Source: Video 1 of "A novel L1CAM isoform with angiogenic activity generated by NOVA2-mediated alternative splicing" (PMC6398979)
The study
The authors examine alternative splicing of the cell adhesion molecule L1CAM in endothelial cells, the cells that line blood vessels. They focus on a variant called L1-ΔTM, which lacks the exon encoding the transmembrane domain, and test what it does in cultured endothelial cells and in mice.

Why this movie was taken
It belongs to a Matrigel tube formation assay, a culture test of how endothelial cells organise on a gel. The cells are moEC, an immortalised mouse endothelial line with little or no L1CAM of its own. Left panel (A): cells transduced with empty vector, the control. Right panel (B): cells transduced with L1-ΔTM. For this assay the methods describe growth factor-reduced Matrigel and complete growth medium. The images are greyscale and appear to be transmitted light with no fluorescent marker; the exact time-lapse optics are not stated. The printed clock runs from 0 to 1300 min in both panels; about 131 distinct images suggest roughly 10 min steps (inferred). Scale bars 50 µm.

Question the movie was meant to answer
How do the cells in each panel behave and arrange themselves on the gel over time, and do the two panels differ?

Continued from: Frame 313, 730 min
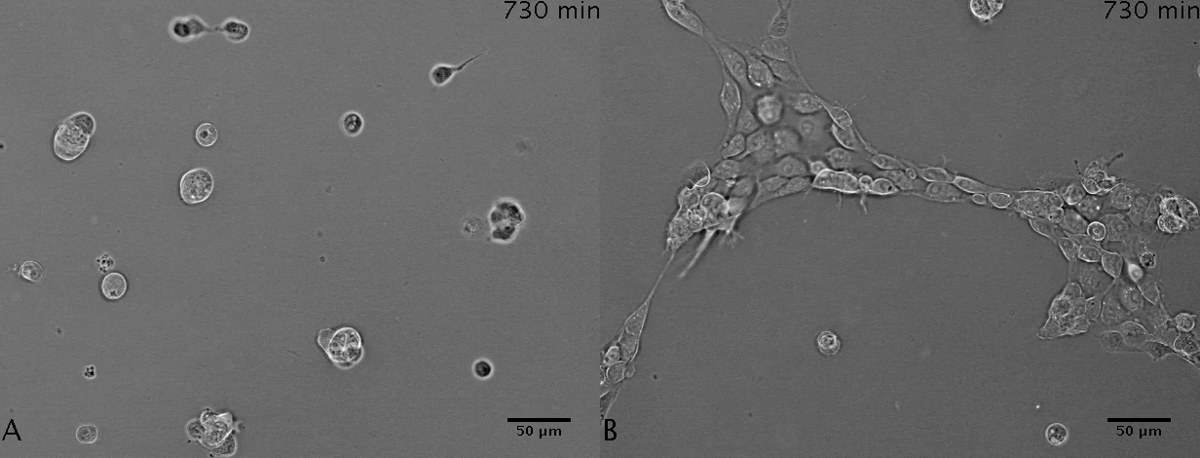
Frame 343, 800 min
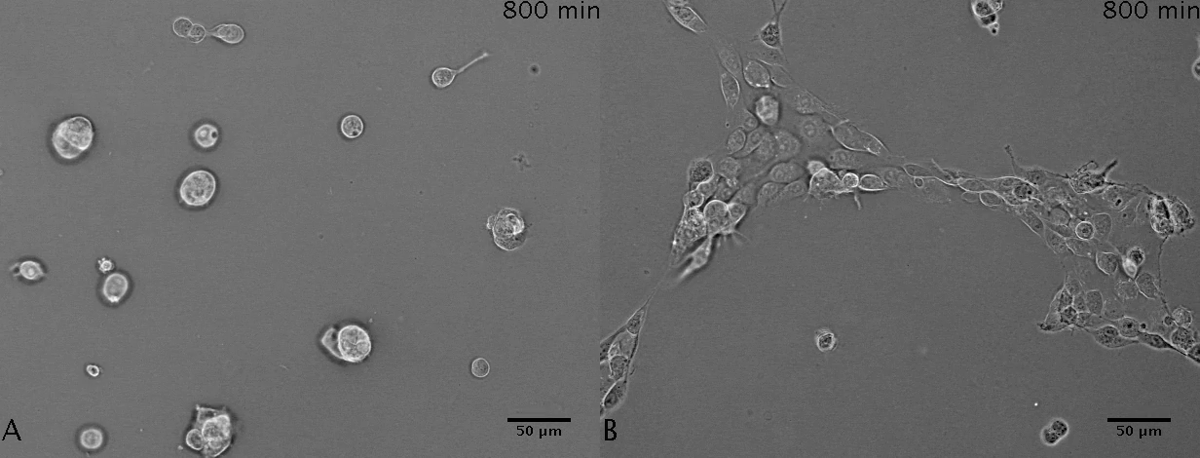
The L1-ΔTM cells are concentrating their tissue into cords, and some links thin as others fill. In the right-hand group, spindle cells line up along the lower edge into a cord, while the region above them looks like a thin sheet crossed by slender strands. Uneven actomyosin tension probably draws cells toward the borders, but the drift in focus hides pale cells in that sheet, so it should not be read as a true hole. The arch's long link also becomes more slender but stays continuous. At its lower arm, a cell body extends along the spiky foot by 770 min, so a member can move outward along an anchored process as well as inward. Cells below the left strand gather farther away, leaving only a faint thread.

The isolated lower L1-ΔTM cell becomes two-lobed by 790 min, possibly dividing despite poor spreading.

Control cells keep compacting: the upper-left clump rounds steadily before the 770 min focus shift. In the upper pair, the two bodies noted at 730 min are two distinct, adjoining cells by 770 min, so division is now likely, and their partner stays attached. A tailed cell keeps its long process without recruiting neighbours, so protrusion alone does not build a network.

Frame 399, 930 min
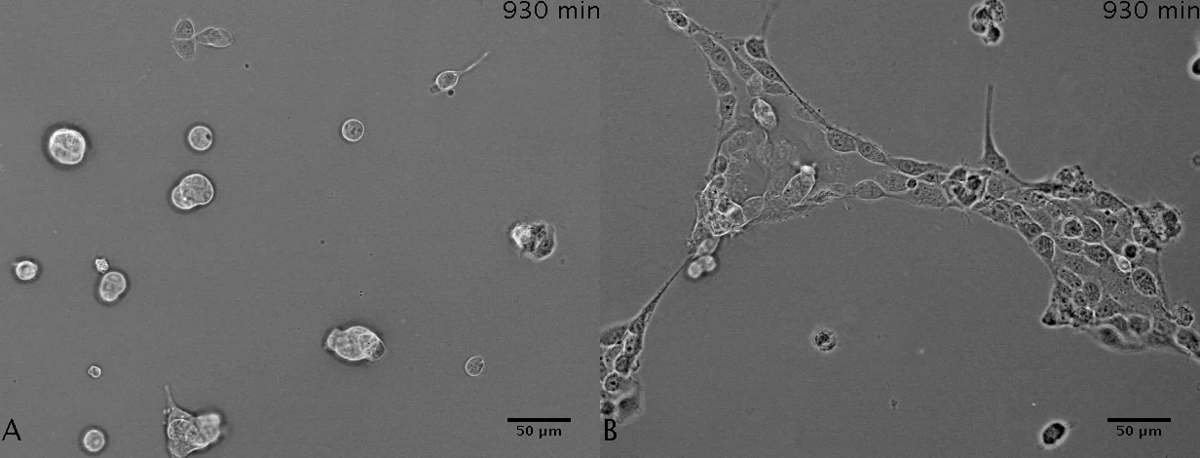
The L1-ΔTM cells are remodelling the fork where the arch's long link enters the right-hand group. From about 820 min a cell there rounds up; paired dense bodies appear at 840–860 min, and neighbouring cells then round and turn within a tight knot of several lobes that still fills the junction at 930 min. Division followed by contraction of the neighbours would fit, but blebbing cannot be excluded; the link holds throughout. Along the arch's upper edge, spindle cells line up on a straight, continuous strand that sharpens from about 860 min, probably carrying tension, while the central cells fade gradually with focus and cannot be said to have left. The left thread, faint at 800 min, is again a taut strand; beside it, a cell slides outward, rounds by 910 min and is two-lobed by 930 min, perhaps in cytokinesis. On the right-hand group's upper edge, another cell steadily extends a long process over bare gel toward a small cluster lying ahead, about 30 µm from its tip at 930 min.

Control cells also protrude: the lower clump grows a spike from about 910 min. In the upper group, the two daughter cells flatten side by side and stay attached to their partner, supporting division; no cord follows. The isolated lower L1-ΔTM cell now looks like one oval with faint projections at its poles.

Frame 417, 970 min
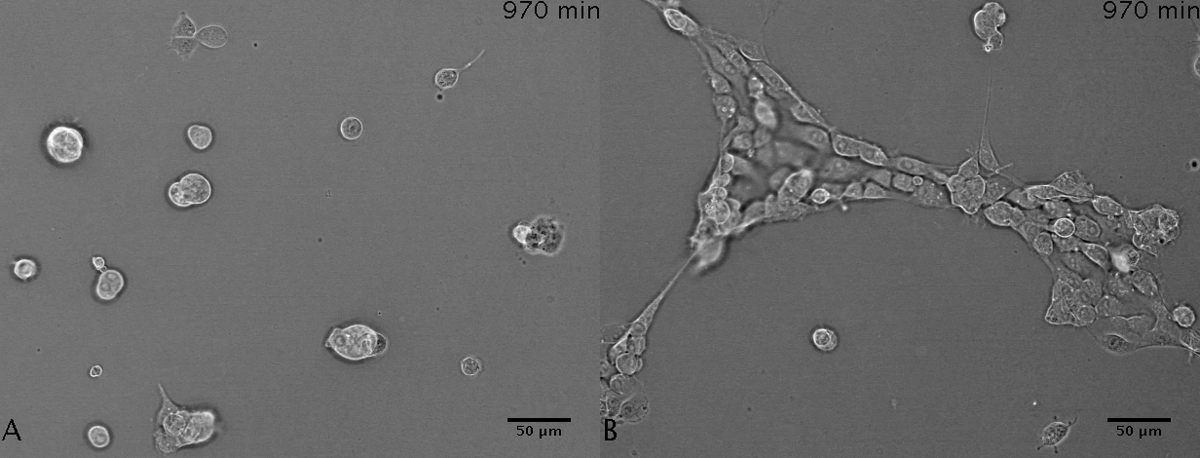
The L1-ΔTM cells keep their network joined while the right-hand group's lower edge remodels into a border cord. Between 940 and 960 min, spindle cells there bow outward from the cells behind them. By 970 min one stretched cell lies on a thin bordering strand, tied in at its ends, while flat, spiky-edged cells and thin membrane still fill the space behind it, so this is thinning rather than detachment. Tension along the strand probably pulls its cells into line. The focal step at 970 min makes cells look rounded, but it also brings the arch's central cells back into view, so their fading at 930 min was largely focal. The exploring cell keeps its long process, grows a short side process near its base by 950 min, and narrows the gap to the cluster ahead.

Beside the left strand, the two lobes become a single oval body by 950 min, so cytokinesis is now less likely there; overlapping cells or a bleb fit better. The isolated lower L1-ΔTM cell has become lemon-shaped with several short processes, the longest at its poles. It is therefore starting to polarise without a visible neighbour.

Control cells change little: their clumps stay compact, and the lower spike persists without recruiting a neighbour.

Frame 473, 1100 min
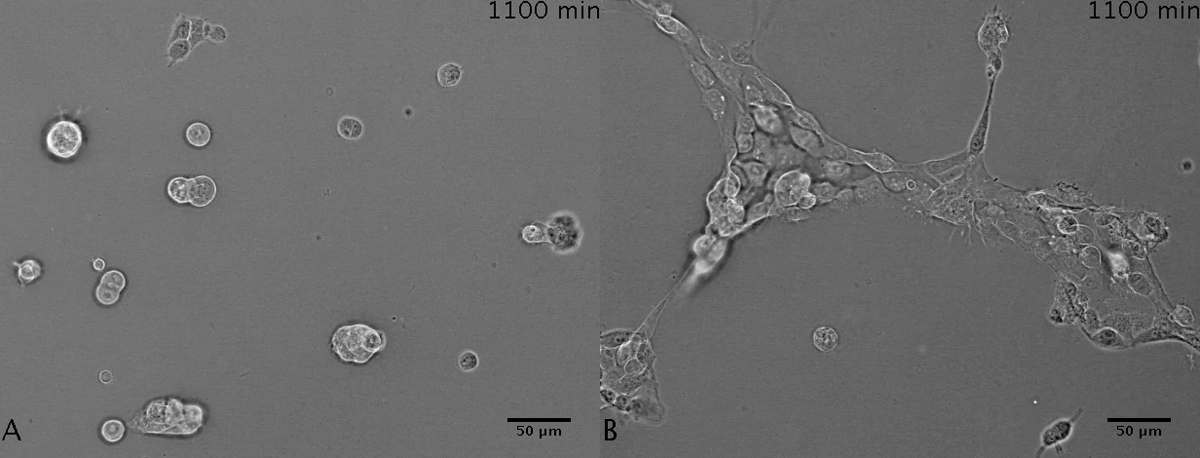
The L1-ΔTM network is recruiting an outlying cluster. The exploring cell's process nears the small cluster above by 1030 min and touches it by 1040 min, while a small body at the cluster's lower end lines up with the link. The link then thickens as the exploring cell elongates along it, and its base splays into several straight strands, as if tension were now passing into the main cord. Adhesion at the new contact probably stabilises the protrusion and lets actomyosin load it; whether released L1-ΔTM guided it cannot be told.

At that base, the compact knot of cells flattens into a thin, spiky-edged sheet, probably re-gripping the gel, though softer focus exaggerates this. On the left, cell bodies leave the strand for the lower group, leaving slender threads. The isolated lower cell lengthens its polar processes to at least 50 µm from tip to tip, so contact with a neighbour is not required for L1-ΔTM cells to polarise.

Control cells mostly lose reach: the tailed cell shortens its process and is round by 1080 min, and the lower clump's spike is gone by about 1050 min. That clump then flattens at one margin, almost touching its round neighbour by 1100 min. In the upper group, however, the partner cell splits in two between 970 and 980 min, probably by division, and the group becomes four attached, flattened cells. It still forms no cord.

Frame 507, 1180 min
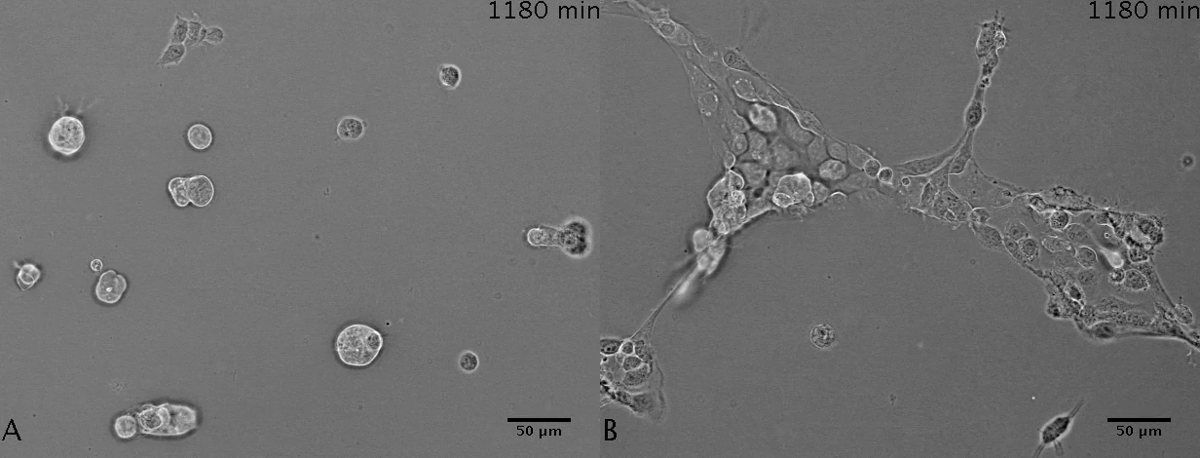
The L1-ΔTM network is drawing its newly recruited outlier into line while cells round up within tensed cords. The former exploring cell's body slides along its link toward the small cluster, which narrows into a chain. At the link's base, the straight strands become a forked foot enclosing a thin web, and the spiky sheet behind it fills with distinct bodies along a smoother edge. Tension passing through the new junction could align both sides.

On the arch's border strand, a spindle cell rounds up by 1130 min beside rounded neighbours and is a sphere about 16 µm across at 1160–1170 min. By 1180 min its place is taken by two touching bodies of about 13 and 11 µm, which together hold most of its volume. That favours division over shrinkage, although blebbing is not excluded, and the border holds. The large lobed cell inside the arch also reshapes repeatedly, consistent with high cortical contractility.

Control cells favour compaction: the central clump smooths into a sphere. The lower clump's flattened margin meets its round neighbour by about 1120 min and then shortens, drawing it against the clump by 1180 min, so contact here ends in aggregation. The isolated, formerly tailed control cell briefly becomes two-lobed at 1150 min and is single again by 1170 min, which fits blebbing.

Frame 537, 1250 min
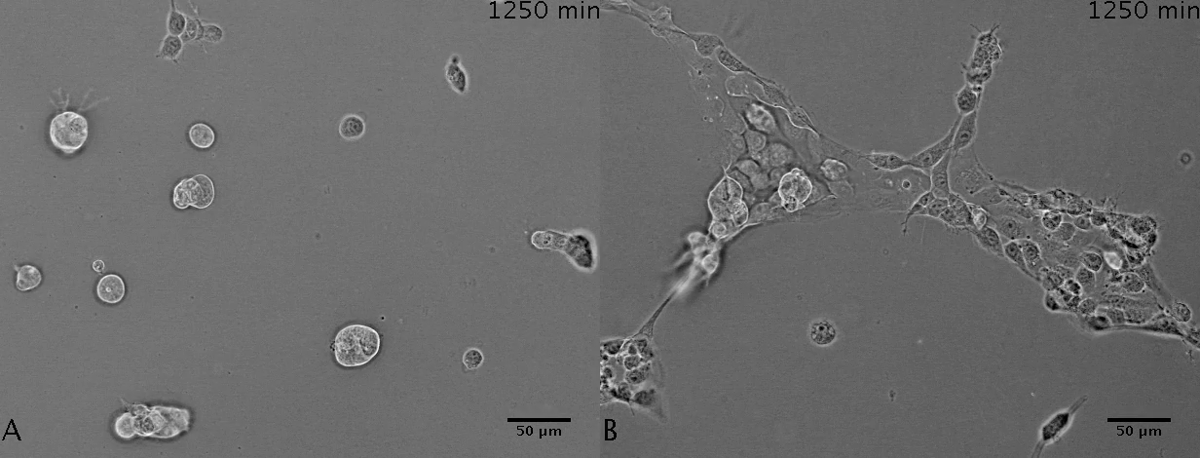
The L1-ΔTM cells are moving their bodies out of the bridge between arch and right-hand group, yet the populations stay joined by a thin, broad sheet. By 1250 min bodies gather beside the branch to the recruited outlier, whose chain shortens as rounded cells slide toward the fork. Actomyosin probably draws bodies toward this loaded junction while spread membrane holds the connection. Clearer outlines at the end are partly focal, but the redistribution builds from about 1220 min.

Of the two small bodies on the border, one develops lobes and a very dense core at 1210–1220 min; the pair then merges optically into a compact, spiky body by 1240 min that tapers into a spindle by 1250 min. At least one of them therefore re-spreads, as expected after division, but whether the dense one survives cannot be told. The arch's large lobed cell keeps gaining and losing bulges, supporting blebbing. The left strand persists, and the isolated lower L1-ΔTM cell stays bipolar with long processes.

One isolated control cell elongates from about 1200 min into a short spindle, about 28 µm long with a terminal bleb, but meets no partner. Most clumps stay round, and the lower clump packs tightly with its new neighbour.

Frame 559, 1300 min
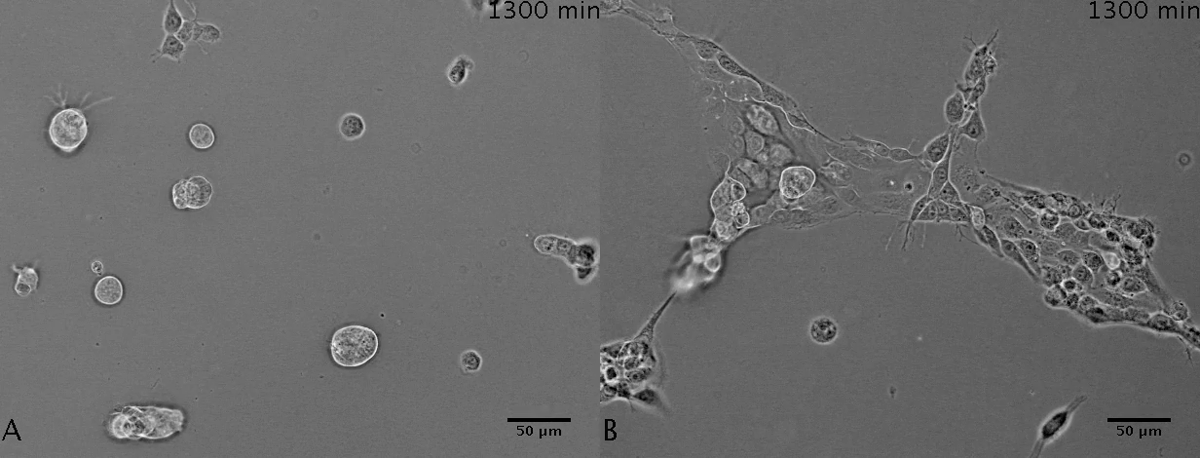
The L1-ΔTM cells end the movie still joined in one network, with members shifting inside it. In the bridge's upper border, slender cells now line the path as a rounder body settles at the fork by 1290 min, continuing the drift of cell bodies toward that junction. Cells in the outlier's chain move from end to end to side by side, probably sliding along shared contacts under tension. The arch's large cell loses its bulges and is nearly round by 1300 min, which supports reversible blebbing, while the clustered cells beside it keep changing shape. The left strand still holds. The isolated lower cell is now a bipolar spindle more than 60 µm long, whereas the other isolated L1-ΔTM cell is still round.

Control cells end mostly as round cells and clumps. The isolated spindle shortens, so its spreading was again transient. The upper four-cell group is the exception: it remains flattened and extends new processes, yet no cord follows. A partition between two nucleus-like centres becomes clear in a body at the right margin by 1290–1300 min, so two cells are joined there, but their origin is unclear.

In these fields, L1-ΔTM cells sustain spreading and tensed contacts, whereas controls mainly compact. Unequal starting density remains a caveat, and neither secretion nor lumens can be judged here.

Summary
Endothelial cells organise on Matrigel by balancing grip on the gel, adhesion to neighbours and contraction. At 0 min both populations are mostly round and separate. L1-ΔTM cells spread and contact neighbours by 180 min, join local chains by 220 min and link their main groups by 310–390 min. They then remodel more than they extend. Thin links become cell-filled cords by 530–620 min, and cells later line up along tensed borders, with thin sheets between some of them (800–970 min). An exploring process recruits an outlying cluster by 1040 min, and the network remains joined at 1300 min despite rounding, probable divisions, blebbing and shifting cells. Straight strands and aligned cells suggest actomyosin tension carried through cell–cell junctions, though neither was measured. In other endothelial cultures, on synthetic fibres, blocking myosin II or ROCK left cells spread but prevented networks (PMC6327038). Control cells protrude and sometimes link, as in the upper pair joined from 280 min, but most spreading is transient. They mainly stay round or compact into clumps, one nearly spherical by 1300 min.

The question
The two populations clearly differ in these fields. L1-ΔTM cells build a connected, continually remodelled network, whereas empty-vector cells mostly remain isolated or aggregate. The 390 min frame shows the divergence, 620 and 930 min show cords against clumps, and 1300 min shows that it lasts. The control upper pair grows into four flattened, attached cells by 1000 min, probably through two divisions, and still forms no cord, so spreading and contact can occur without a network following.

The movie answers the behavioural question clearly, but only partly supports L1-ΔTM as the cause. The L1-ΔTM field starts with roughly 65 cells against about 40, and each condition appears as one field. Secretion, signalling and lumen formation cannot be judged.

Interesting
1. Control cells cohere while spreading poorly (530–1300 min). L1-ΔTM may therefore shift the balance toward matrix grip rather than supply basic cell–cell adhesion. Confidence is moderate. Density-matched cultures with integrin-blocking or integrin-activating antibodies, plus focal-adhesion and cadherin staining, would test this.

2. Two isolated L1-ΔTM cells behave differently. One stays largely round and withdraws its spikes by 680 min; the other stays round or oval until about 930 min, then polarises and becomes a spindle over 60 µm long by 1300 min, with no visible neighbour. Contact is therefore not strictly required, though it may speed spreading. Confidence is low, because the cells might differ in expression or health, and the spindle lies at the field's edge. Tagged L1-ΔTM, sparse seeding, mixed cultures and conditioned medium on control cells could separate these possibilities.

3. Cells round up inside loaded cords without breaking them: in the lower group at 360–410 min, at the fork at 820–930 min and on the arch's border at 1130–1180 min. The first is well supported as a division, the others less so. Neighbours may take over the load while one member lets go. Confidence is moderate for continuity and low for the mechanism. Nuclear and myosin reporters, strand laser cutting and a death marker would test it.

